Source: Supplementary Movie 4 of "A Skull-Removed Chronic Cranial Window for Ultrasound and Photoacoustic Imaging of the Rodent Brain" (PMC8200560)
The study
The authors remove the top of the skull in mice, suture the scalp back over the opening, let it heal, and test the animals with ultrasound and photoacoustic imaging, including imaging of blood-related signal changes in the brain.

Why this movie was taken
It is the no-stimulation condition for the plane labelled hindbrain; companion movies show left or right forepaw pinching. A living, lightly anaesthetised mouse (1% isoflurane; strain not stated for this movie) is imaged in one coronal plane by photoacoustic computed tomography with a ring detector. No dye or genetic sensor is described; 850 nm light pulses make absorbing tissue, notably blood, emit ultrasound. Single panel: grey is the structural image (photoacoustic amplitude); the black-red-yellow-white overlay is fractional signal change (ΔPA/PA, 0 to 16%). The laser fires at 10 Hz; frames with breathing motion were removed; no clock is printed, so playback timing is unknown. Scale bar 3 mm.

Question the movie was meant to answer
Without external stimulation, does the photoacoustic signal in this plane change over time, and if so where and by how much?

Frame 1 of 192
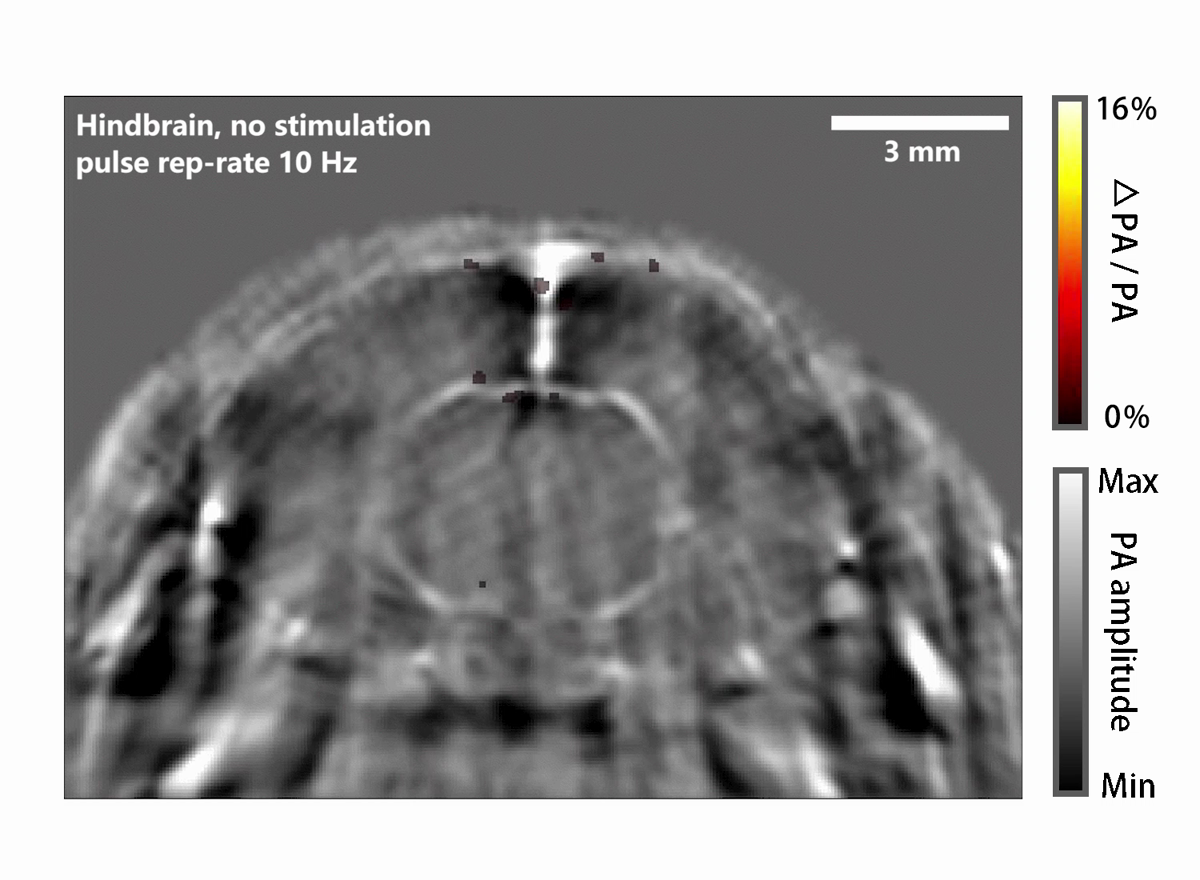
The plane cuts across the head of a living mouse, where haemoglobin in red cells is the main absorber, so the grey image is largely a map of blood. The healed scalp arches over the brain. Beneath it, the strongest absorber is a midline vessel, probably the superior sagittal sinus, with a vein or venous complex descending between the hemispheres. A thin rim, about 5 mm wide, encloses a paler core and probably marks pial vessels around the brainstem or midbrain, with tissue of the hemispheres on either side.

In the brain generally, active neurons and astrocytes signal arterioles to dilate, and the inflow of oxygenated blood outpaces oxygen use. At 850 nm oxyhaemoglobin absorbs more than deoxyhaemoglobin, so the signal should rise with blood volume or oxygenation; it reports neural activity only indirectly. With no paw pinch, this run tests how much it varies on its own, through vasomotion, ongoing activity, or noise and residual motion. Isoflurane also dilates vessels and dampens neural activity.

At this moment the circulation is near its reference level. Only a few tiny patches, all near the bottom of the 0–16% scale, lie around the midline vessel, the top of the rim and the scalp–brain border, with one deep in the core. They are too small and scattered to indicate a regional response.

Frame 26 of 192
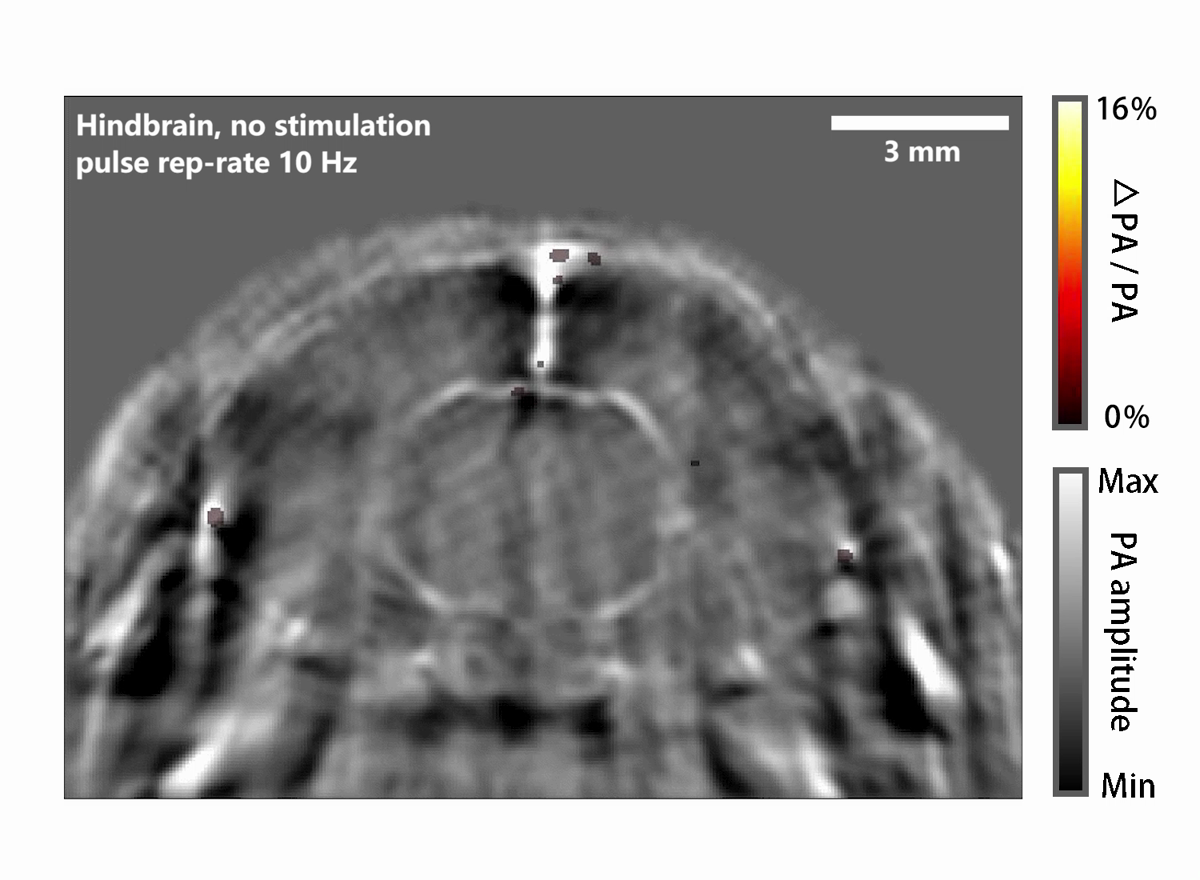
The unstimulated circulation fluctuates weakly without developing a lasting response. A first small rise marks the top of the sinus, the shaft of the midline vein and the outer edge of one large lateral vessel. It almost vanishes, then a broader rise spreads along the sinus, the scalp–brain border, the upper rim around the core, both lateral vessels and sites near the skull base, before receding to a few spots. Most displayed pixels lie below 1% and the strongest near 1.5%, at the bottom of the 0–16% scale.

This pattern follows blood-rich structures and sharp borders on both sides, while most brain tissue between them stays below display. That argues against local neurovascular coupling and favours a shared cause, probably vascular pulsation, residual breathing movement or another slight displacement of vessel edges; pulse-to-pulse laser variation could also contribute. In mice under isoflurane the heart beats about 466 times a minute and breathing runs near 104 a minute [PMC11004241], so 10 Hz sampling is too slow to follow each heartbeat. Slow vasomotion cannot be judged without a time base.

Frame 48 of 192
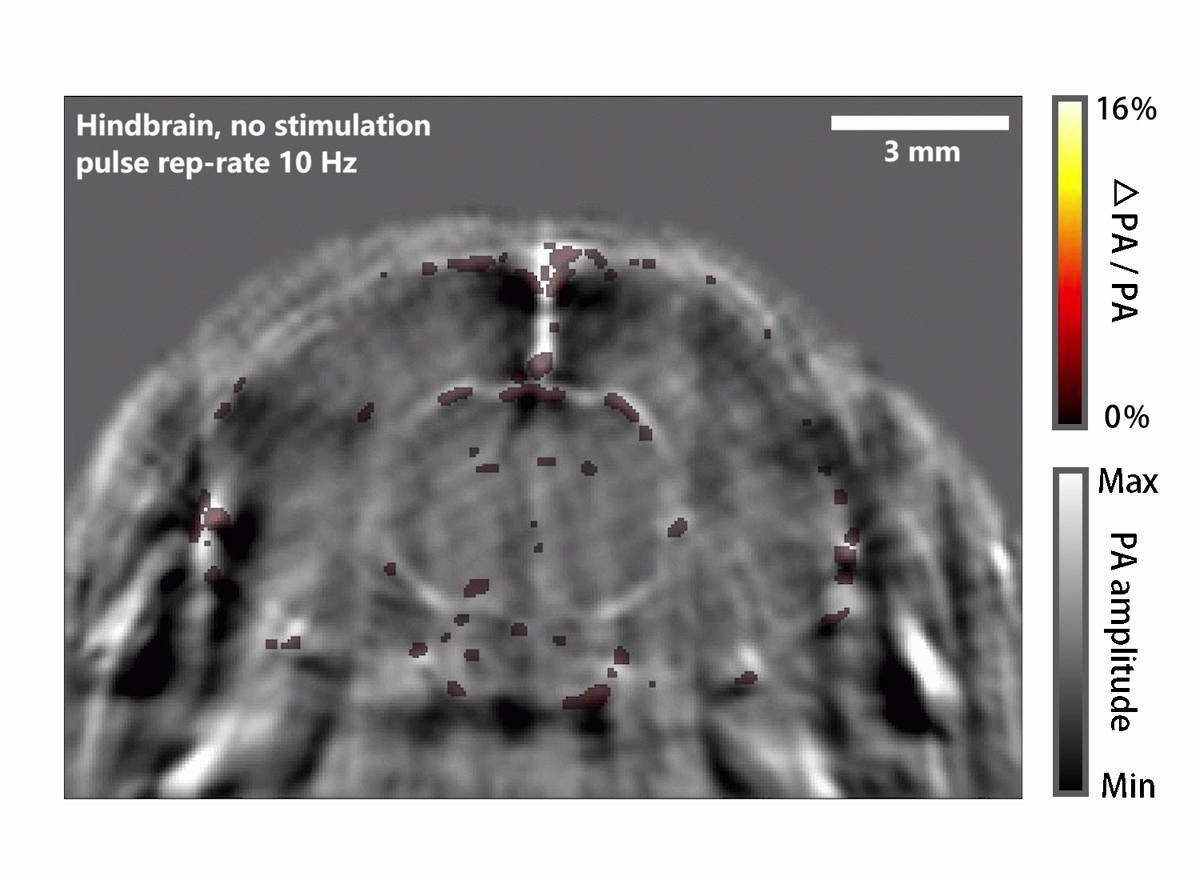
The unstimulated circulation keeps fluctuating as a whole rather than building a regional response. Weak rises appear, fade and return at the same places: the midline sinus and vein, the scalp–brain border beside them, the top of the rim and the large lateral vessels. Twice they vanish completely. After the second blank they return over two map updates, first along the sinus, its borders and one lateral vessel, then in their widest spread so far, now including small patches in the core and many near the skull base. All remain near the bottom of the 0–16% scale.

Because distant vessels on both sides rise together, a shared cause gains support: probably pulsatile blood volume, slight tissue displacement or laser-energy variation. The core patches are scattered and do not fill a recognisable nucleus or tract, so they are probably weak fluctuations crossing the display threshold. Neurovascular responses usually develop over about a second or more; if these map updates are nearly consecutive pulses, this return is too fast, but removed breathing frames and unknown playback timing leave that open.

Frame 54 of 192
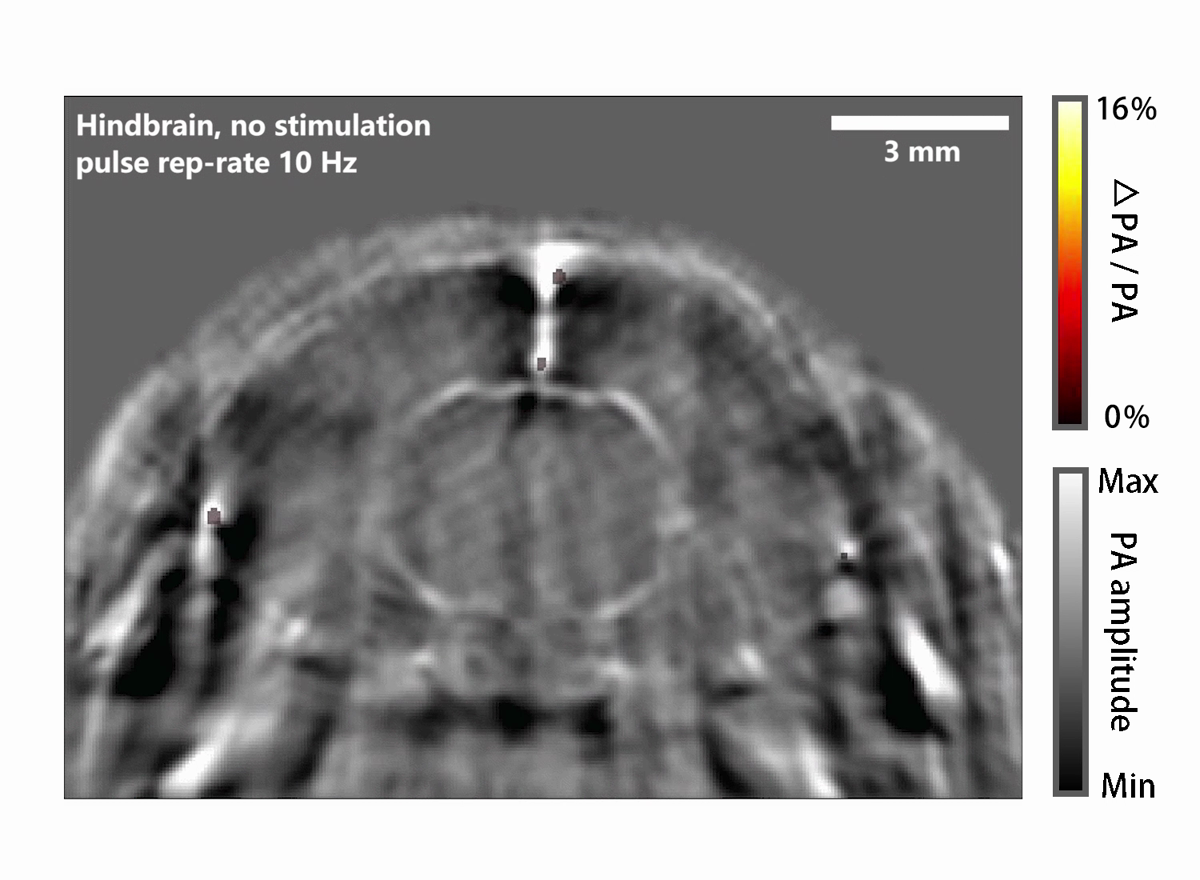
The unstimulated circulation falls back close to its reference level after the broad rise of the last note. The rise does not fade evenly. The scattered core patches mostly disappear first, while the sinus, adjoining scalp–brain border and lateral vessel on one side gain coverage. Then nearly everything drops below display together, leaving small spots on the midline vein and the large lateral vessels, still near the bottom of the 0–16% scale.

The brief core patches give no sign of a sustained neurovascular response. A haemodynamic response would probably decay more gradually, although the map changes in held steps and its real timing is unknown. At its peak, the overlay also covers the dark flanks of the strongest vessels, which are probably reconstruction undershoot rather than blood. This favours residual displacement or a shared change in signal strength, though pulsatile blood volume could contribute. Laser variation alone should scale all tissue by a similar fraction, so it explains the vessel-centred pattern only if display thresholding favours strong signals.

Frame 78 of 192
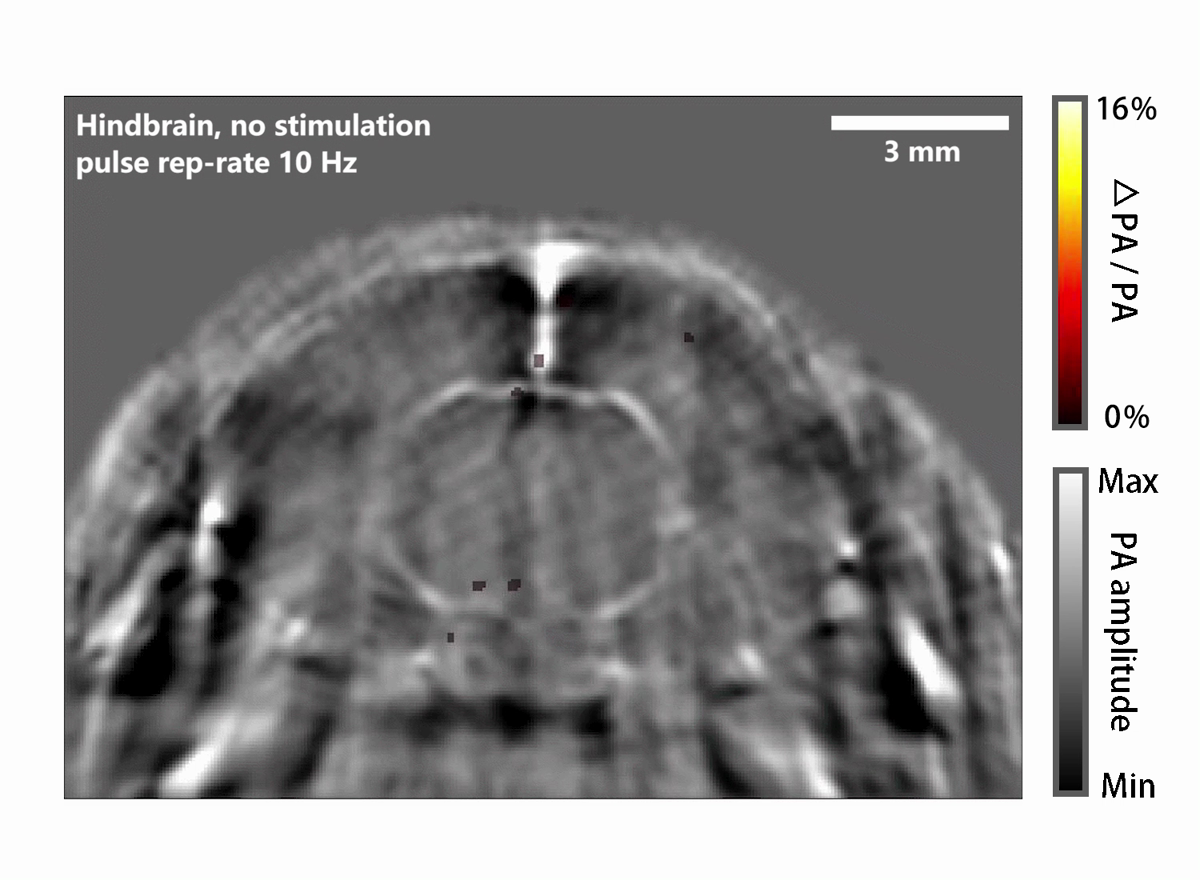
The unstimulated circulation passes through two brief, weak rises, near frames 56 and 70, and again settles near reference. Both recruit much the same places: the sinus and adjoining scalp–brain border, the junction of the midline vein with the rim, and the large lateral vessels. Between them the circulation is not silent. For four map updates a smaller layout persists, on the top of the sinus, parts of the vein's shaft and the outer edge of one lateral vessel, which the first small rise of the run also showed.

Two recurring layouts suggest a real influence on these vessels rather than random noise alone. Slight movement in more than one direction could do this, driven by the heart, residual breathing or both; a rapid mouse pulse sampled at 10 Hz would be aliased, so its rhythm would not be recognisable.

A few isolated patches also appear on the ventral rim of the core. Now the lateral vessels have dropped below display, leaving small spots on the midline vein, two in the ventral core and a few elsewhere. None grows into a sustained regional response, and all stay near the bottom of the 0–16% scale.

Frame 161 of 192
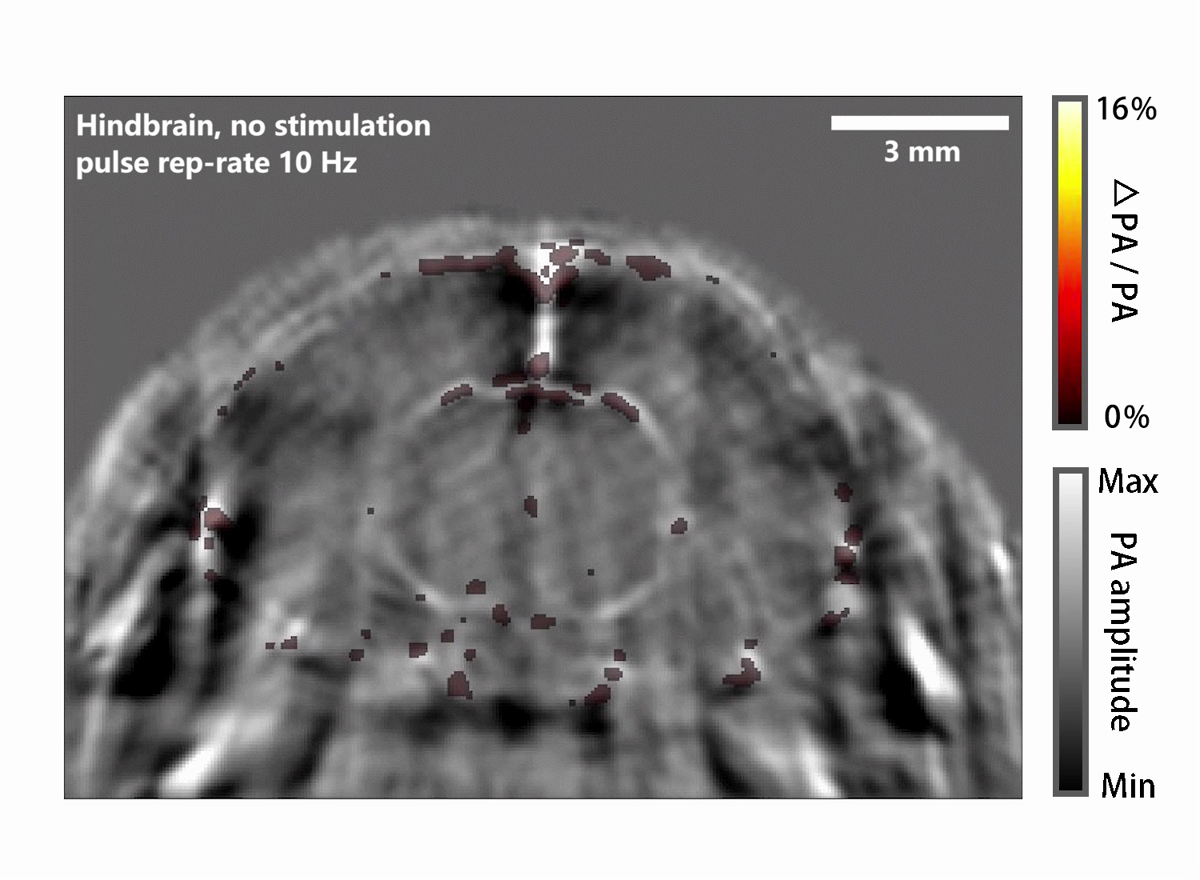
The unstimulated circulation has passed through a run of brief, weak rises and is now in one of its broadest. Others came near frames 84, 89, 98, 109 and 139–146, at irregular spacing. The first four each lasted one map update and the last about three; around 81 and 111 nothing was displayed. In between, the smaller layout returned several times, at the top of the sinus, on the vein's shaft and on one lateral vessel's outer edge, most clearly near 120 and 150–154. Near 128 a short row of patches crossed the middle of the core and was gone at the next update, giving no sign of a sustained regional response.

Now the sinus, the adjoining scalp–brain border, the rim junction, paired arcs on the upper rim, probably pial vessels, and the lateral vessels on both sides are all above display, along with many spots near the ventral rim and skull base. The core holds only a few small patches. Nearly all displayed pixels are near 1% or less.

Much of the signal follows the undersides of these structures plus the lower end of the midline vein, while the vein's vertical shaft is largely spared. A slight dorsoventral shift would do this, because it changes horizontal edges more than the sides of a vertical vessel. The grey image is a fixed picture, so such a shift is inferred, not seen; pulsatile blood volume could still contribute.

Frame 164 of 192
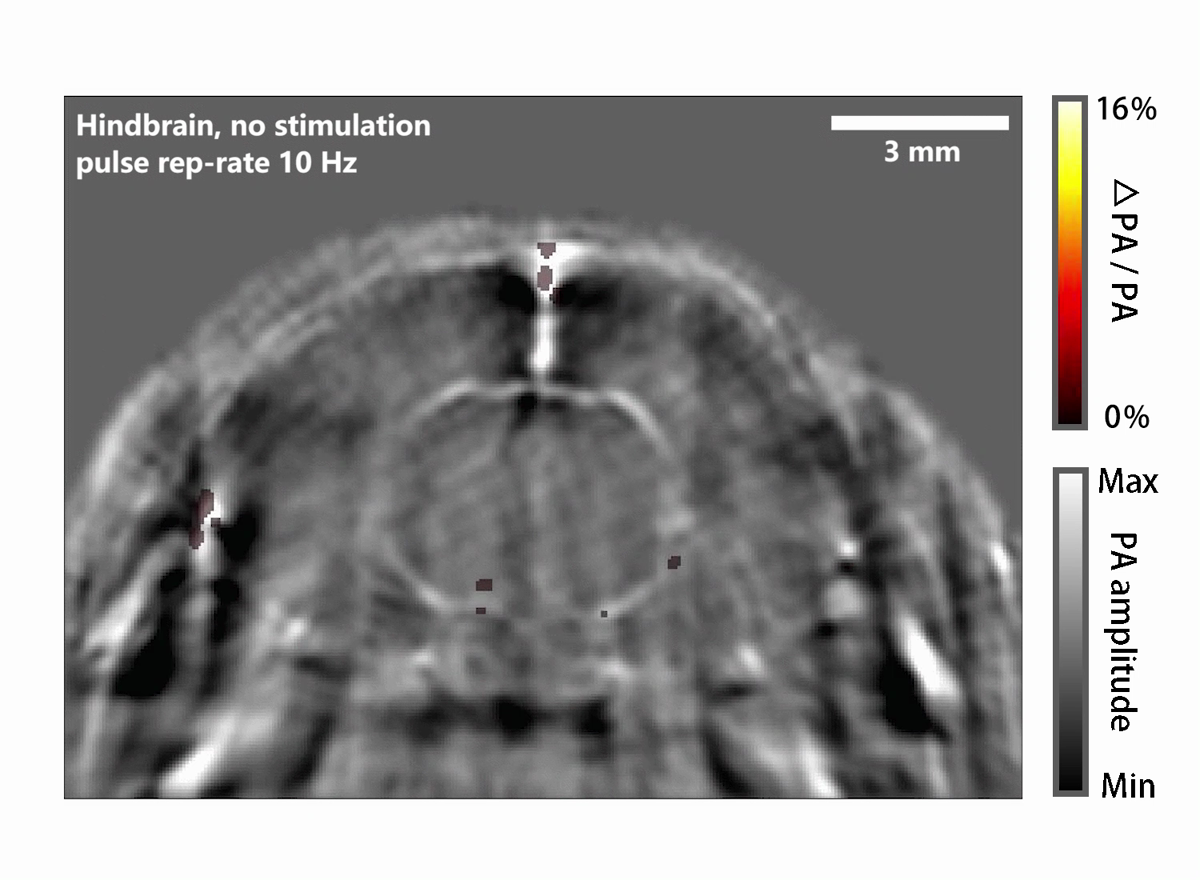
The unstimulated circulation drops from the broad rise to near reference in a single step. The scalp–brain border, rim junction, pial arcs, skull-base spots and one side's lateral vessels all fall below display together. If these are consecutive 10 Hz pulses, the drop is too fast for a neurovascular response to decay; removed breathing frames could hide a longer gap.

What remains is partly relocated. The sinus now shows small patches within its bright interior instead of along its underside, and the other lateral vessel shows them mainly on its outer edge. A laser-energy change alone would not readily move the signal within a vessel, so slight tissue displacement, possibly driven by the pulse, is more likely; noise could explain the smallest spots.

One ventral patch in the core stays nearly in place while the shared rise collapses, so patches there follow neither phase consistently. The rest of the core stays clear, with no regional response.

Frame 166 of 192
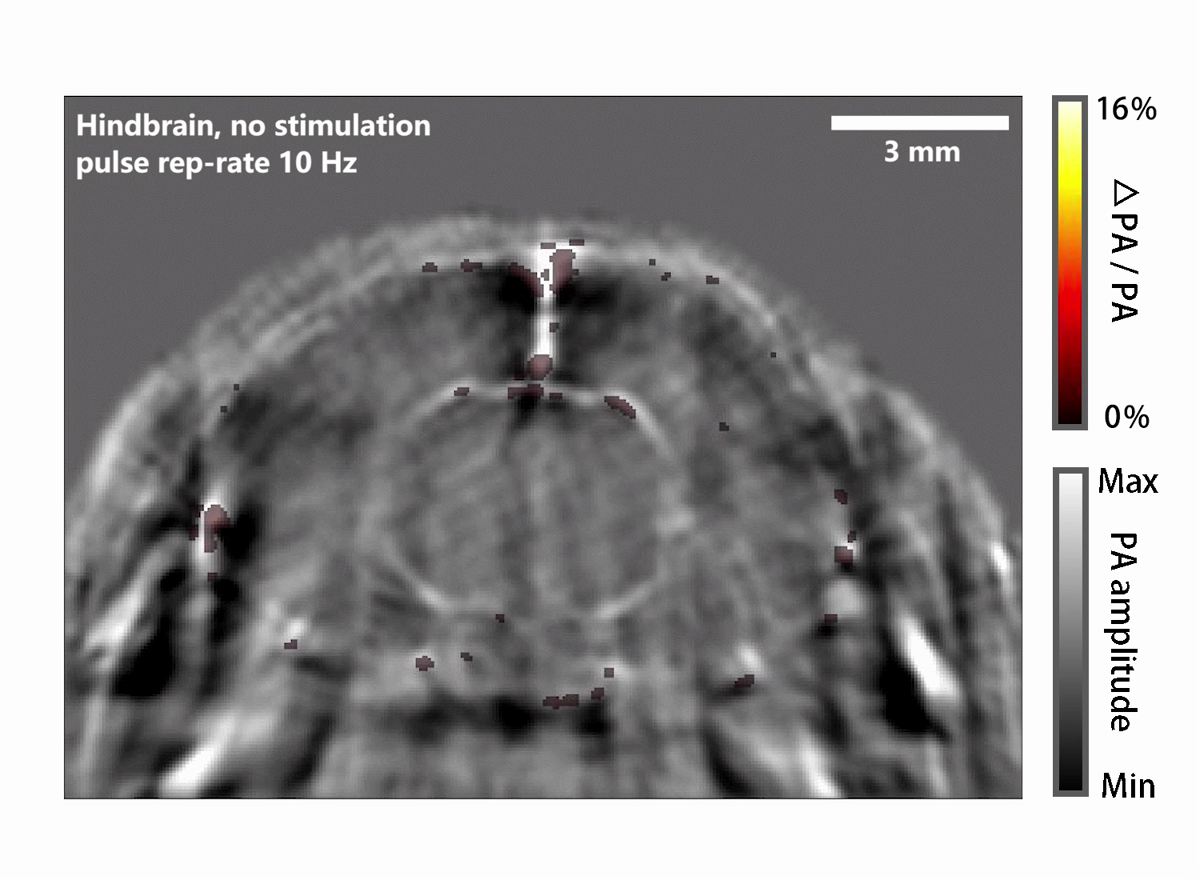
The unstimulated circulation swings back from near reference into another broad, weak rise, again in a single step after one unchanged frame. The sinus and adjoining scalp–brain border, the lower end of the midline vein, the rim junction, parts of the upper pial arcs, the large lateral vessels on both sides and scattered skull-base sites rise together. All stay near the bottom of the 0–16% scale.

The same vessels have now lost and regained signal within two map updates, which favours a fast shared cause over neurovascular dilation: possibly cardiac pulsation, the slight tissue movement it drives, or breathing movement left after the worst frames were removed. The vein's shaft is again largely spared. In one lateral vessel, signal shifts from the outer edge into the bright interior, and the sinus patches move toward its sides, as small displacements could produce; pulsatile blood volume may add to this.

The ventral core patch disappears as the shared rise returns, so it was not a lasting local response, and the core's interior is now essentially clear.

